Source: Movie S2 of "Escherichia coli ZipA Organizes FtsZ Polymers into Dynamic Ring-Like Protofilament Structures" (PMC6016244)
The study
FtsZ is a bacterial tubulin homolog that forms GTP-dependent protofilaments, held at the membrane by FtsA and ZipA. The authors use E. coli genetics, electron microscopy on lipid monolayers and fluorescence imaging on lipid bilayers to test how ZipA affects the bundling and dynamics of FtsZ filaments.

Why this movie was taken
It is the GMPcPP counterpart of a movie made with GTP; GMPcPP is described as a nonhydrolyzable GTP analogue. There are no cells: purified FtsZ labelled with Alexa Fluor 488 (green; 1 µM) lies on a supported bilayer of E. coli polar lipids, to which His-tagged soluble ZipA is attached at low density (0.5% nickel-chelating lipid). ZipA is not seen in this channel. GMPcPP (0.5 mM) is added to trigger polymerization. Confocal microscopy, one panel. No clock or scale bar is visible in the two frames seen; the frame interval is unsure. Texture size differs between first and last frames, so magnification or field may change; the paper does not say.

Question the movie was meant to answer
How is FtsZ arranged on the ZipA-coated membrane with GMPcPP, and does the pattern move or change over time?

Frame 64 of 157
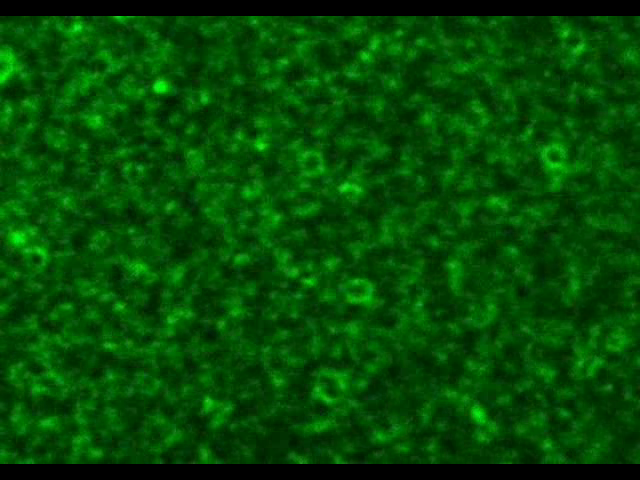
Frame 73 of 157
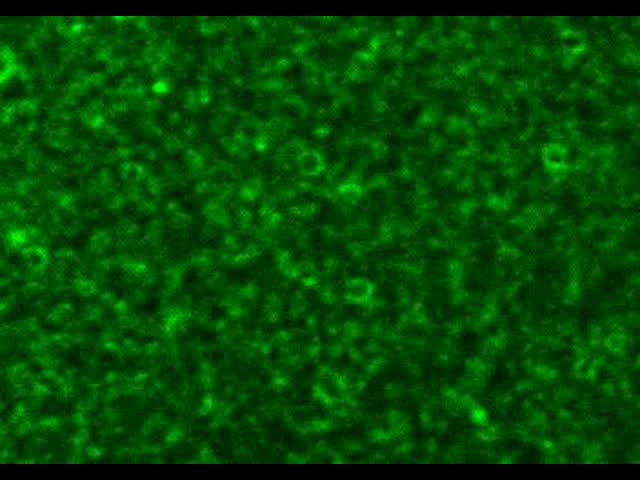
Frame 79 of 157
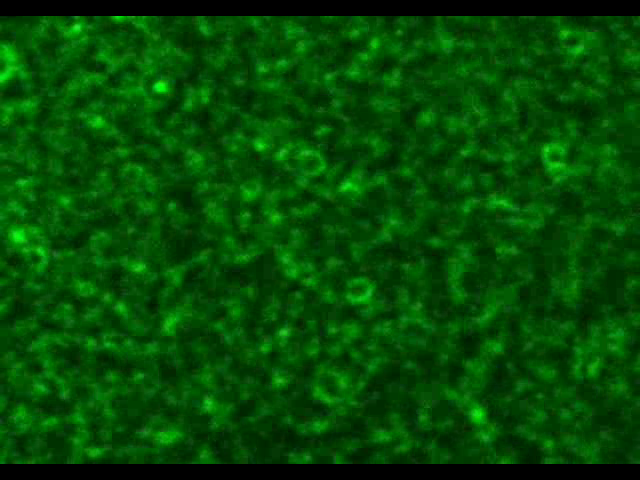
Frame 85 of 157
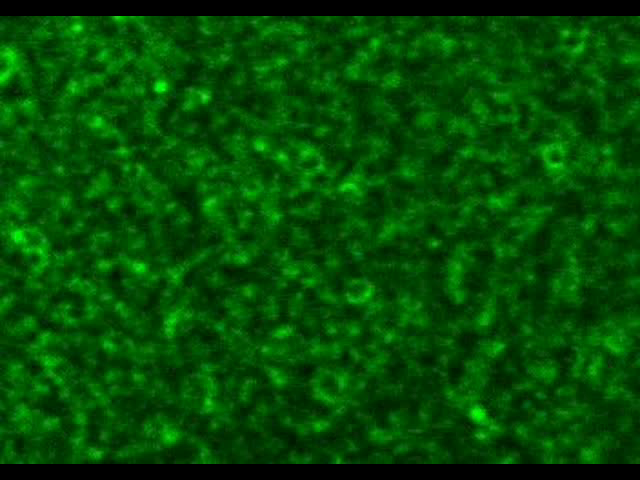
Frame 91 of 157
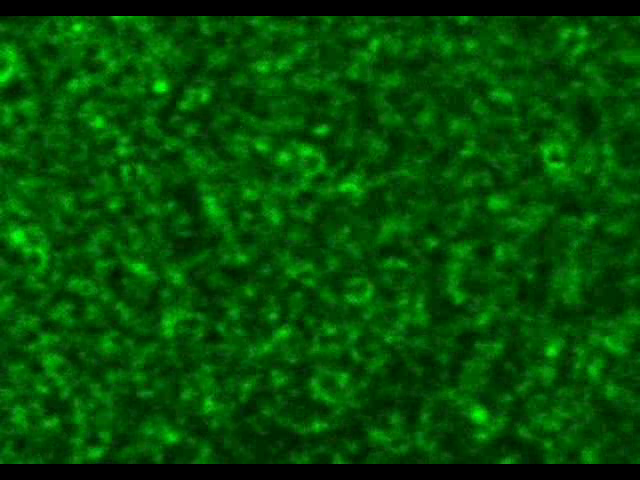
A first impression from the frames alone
FtsZ coarsens in place with a nucleotide meant to block hydrolysis. Seen: the fine field of puncta becomes fewer, larger, brighter clusters and short strands separated by growing dark gaps, with no travel. The central and large lower rings keep their sites and spacing, so a change of magnification or field does not explain the larger texture. The earlier measurement recorded in the summary has both bright area and FtsZ-poor area increasing. Known: hydrolysis normally drives subunit turnover, so rearrangement here needs another source. Inference: short filaments diffuse on mobile ZipA, stick laterally and rarely leave, so FtsZ, and perhaps ZipA with it, is drawn out of the gaps. A slow focus change, continued binding from solution or residual hydrolysis are alternatives.

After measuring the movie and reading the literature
FtsZ film coarsens in place, cause unknown
In one movie labelled as using a barely hydrolysable nucleotide, a fine film of the bacterial division protein FtsZ becomes larger bright patches and wider dark gaps without drifting, but tests found no sign that existing gaps drain into neighbouring patches, so the cause is unknown.

The tests that the proposed mechanism needs came out negative or cannot be run. If FtsZ were drawn out of gaps into neighbouring clusters, gaps picked beforehand should darken more than bright areas; they do not (+1.37 v +1.09, then -0.02 v -1.06). Changing patches should carry a depletion halo; theirs matches random surrogates. Larger patches do not grow more. There is no ZipA channel, z-stack, clock or washout.

What is seen: purified FtsZ on sparse ZipA, labelled GMPcPP, becomes coarser in this one movie of 26 distinct images. Autocorrelation half-width grows 6.1 to 8.2 px and contrast 0.26 to 0.40. From image 10 on, contrast rises in 12 of 12 tiles and texture length in 11 of 12. Bright patches fall from 204 to 141 and double in mean area; the dark fraction doubles from 0.14 to 0.28. Nothing drifts or flows.

Brightness rises to about frame 106, then drops and stays level. In the level phase coarsening is fastest, and the darkest levels fall and brightest rise in 12 of 12 tiles at near-constant mean. So the distribution widens without net gain, but through turnover at new positions rather than simple draining of old gaps. A single blur fails, and a linear display change fails because fine contrast is unchanged while coarse contrast rises 1.43-fold. A slow move through a thick layer remains possible.

Cause is untested. Most late patches overlap a single earlier one (92 of 141), 24 overlap several and 25 none; 48 of 191 earlier ones vanish. Lateral association, exchange with solution, residual hydrolysis and focus all remain.

In the GTP movie contrast falls while texture length rises slightly. It is also more static per image than this movie, opposite to the paper's description, though intervals are unknown. By eye, S2 resembles panel 6A (GTP) and S1 panel 6B (GMPcPP). A mix-up is not shown, but the surprise rests on the label.

The paper mentions no coarsening in the text read or in Figs 5, 6, S3, S4, S5. Nearest is PMC6566678: loosely tethered FtsZ condensing into thicker bundles with GTP. What remains new is the description in one GMPcPP-labelled movie, of modest interest until repeated with focus control.

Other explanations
1. Focus change or a different plane of a thick layer: about 25% as main cause. For: brightness surge and drop at frames 94-118, 20% wider narrow peaks, pattern decorrelation, and no depletion of old gaps. Against: a single blur fails, ring sites persist, lag-one correlation is smooth at 0.88-0.96 in mid and coarse bands. Cannot be settled without a z-stack.
2. Continued binding: contributes while the mean rises to frame 106; alone it does not give the late fall of the 5th percentile in 12 of 12 tiles at flat mean. Balanced binding and loss remains open. About 10% as sole cause.
3. Residual hydrolysis, contaminating GTP or passive exchange as source of turnover: plausible, about 30%, untestable here; overlaps the main explanation.
4. Movies or panels interchanged: about 15%, by appearance only. S2 resembles Fig. 6A (GTP), S1 resembles Fig. 6B (GMPcPP). Per image S1 is more static (r=0.88 at lag 25, one region) than S2 (image 1 v 26, r=0.26-0.39). Against: no field was matched to a panel, intervals are unknown, filters and zoom differ.
5. Bilayer remodelling under the protein: about 10%, no lipid channel.
6. Drift, magnification, saturation, linear display change: excluded.
These overlap and do not sum to one.

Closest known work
Nearest opened: PMC6566678 (passages). E. coli FtsZ loosely attached to a bilayer by PEG starts as curved filaments and later condenses into thicker bundles. Same: reorganisation in place over time. Differs: GTP, covalent link, AFM, no ZipA anchor. Left as new: only a description of coarsening in one movie labelled GMPcPP with low-density ZipA.
PMC6917738 (opened, passages): bundle width and correlation length stay constant for FtsZ/FtsA and grow with ZapA; GTP-driven treadmilling, crosslinker.
PMC5979038 (opened, passages): GTPase-dead T108A chimera forms static rings that grow from nucleation points with almost no turnover; dense surfaces give jammed bundles. Differs: mts anchor; no coarsening in the passages read. It argues against large spontaneous rearrangement without hydrolysis.
PMC7320174 (opened, passages): low-GTPase D212G vortices static; cites Mateos-Gil 2012 on a dynamic ZipA-tethered network (original not available).
PMC5651908 (opened, two passages): FtsZ binds ZipA beads beyond monolayer capacity, so a thick layer is plausible.
PMC9098913 (opened, passages): FtsA/FtsZ reorganisation by temporal correlation.
PMC10709145, PMC11473364: listing only.

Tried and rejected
Repeated frames, drift, saturation, single blur, linear gain or offset: rejected as sole causes. Steady addition alone: rejected for the late phase only.
Withdrawn from my first draft: 'gaps lose intensity while patches gain it' as a pixel-level statement. It came from choosing pixels on the last image and did not survive selection on an earlier image. The 'faint negative halo' matches surrogates and is no evidence.
Not found: size-dependent growth, dominant fusion. Rising skew: fails. Ring profiles as a focus standard: contaminated by neighbours. Rotation: nothing consistent. A displacement run failed on an argument error and was redone. Ten literature searches found no report of this coarsening; the set is openly licensed papers only.

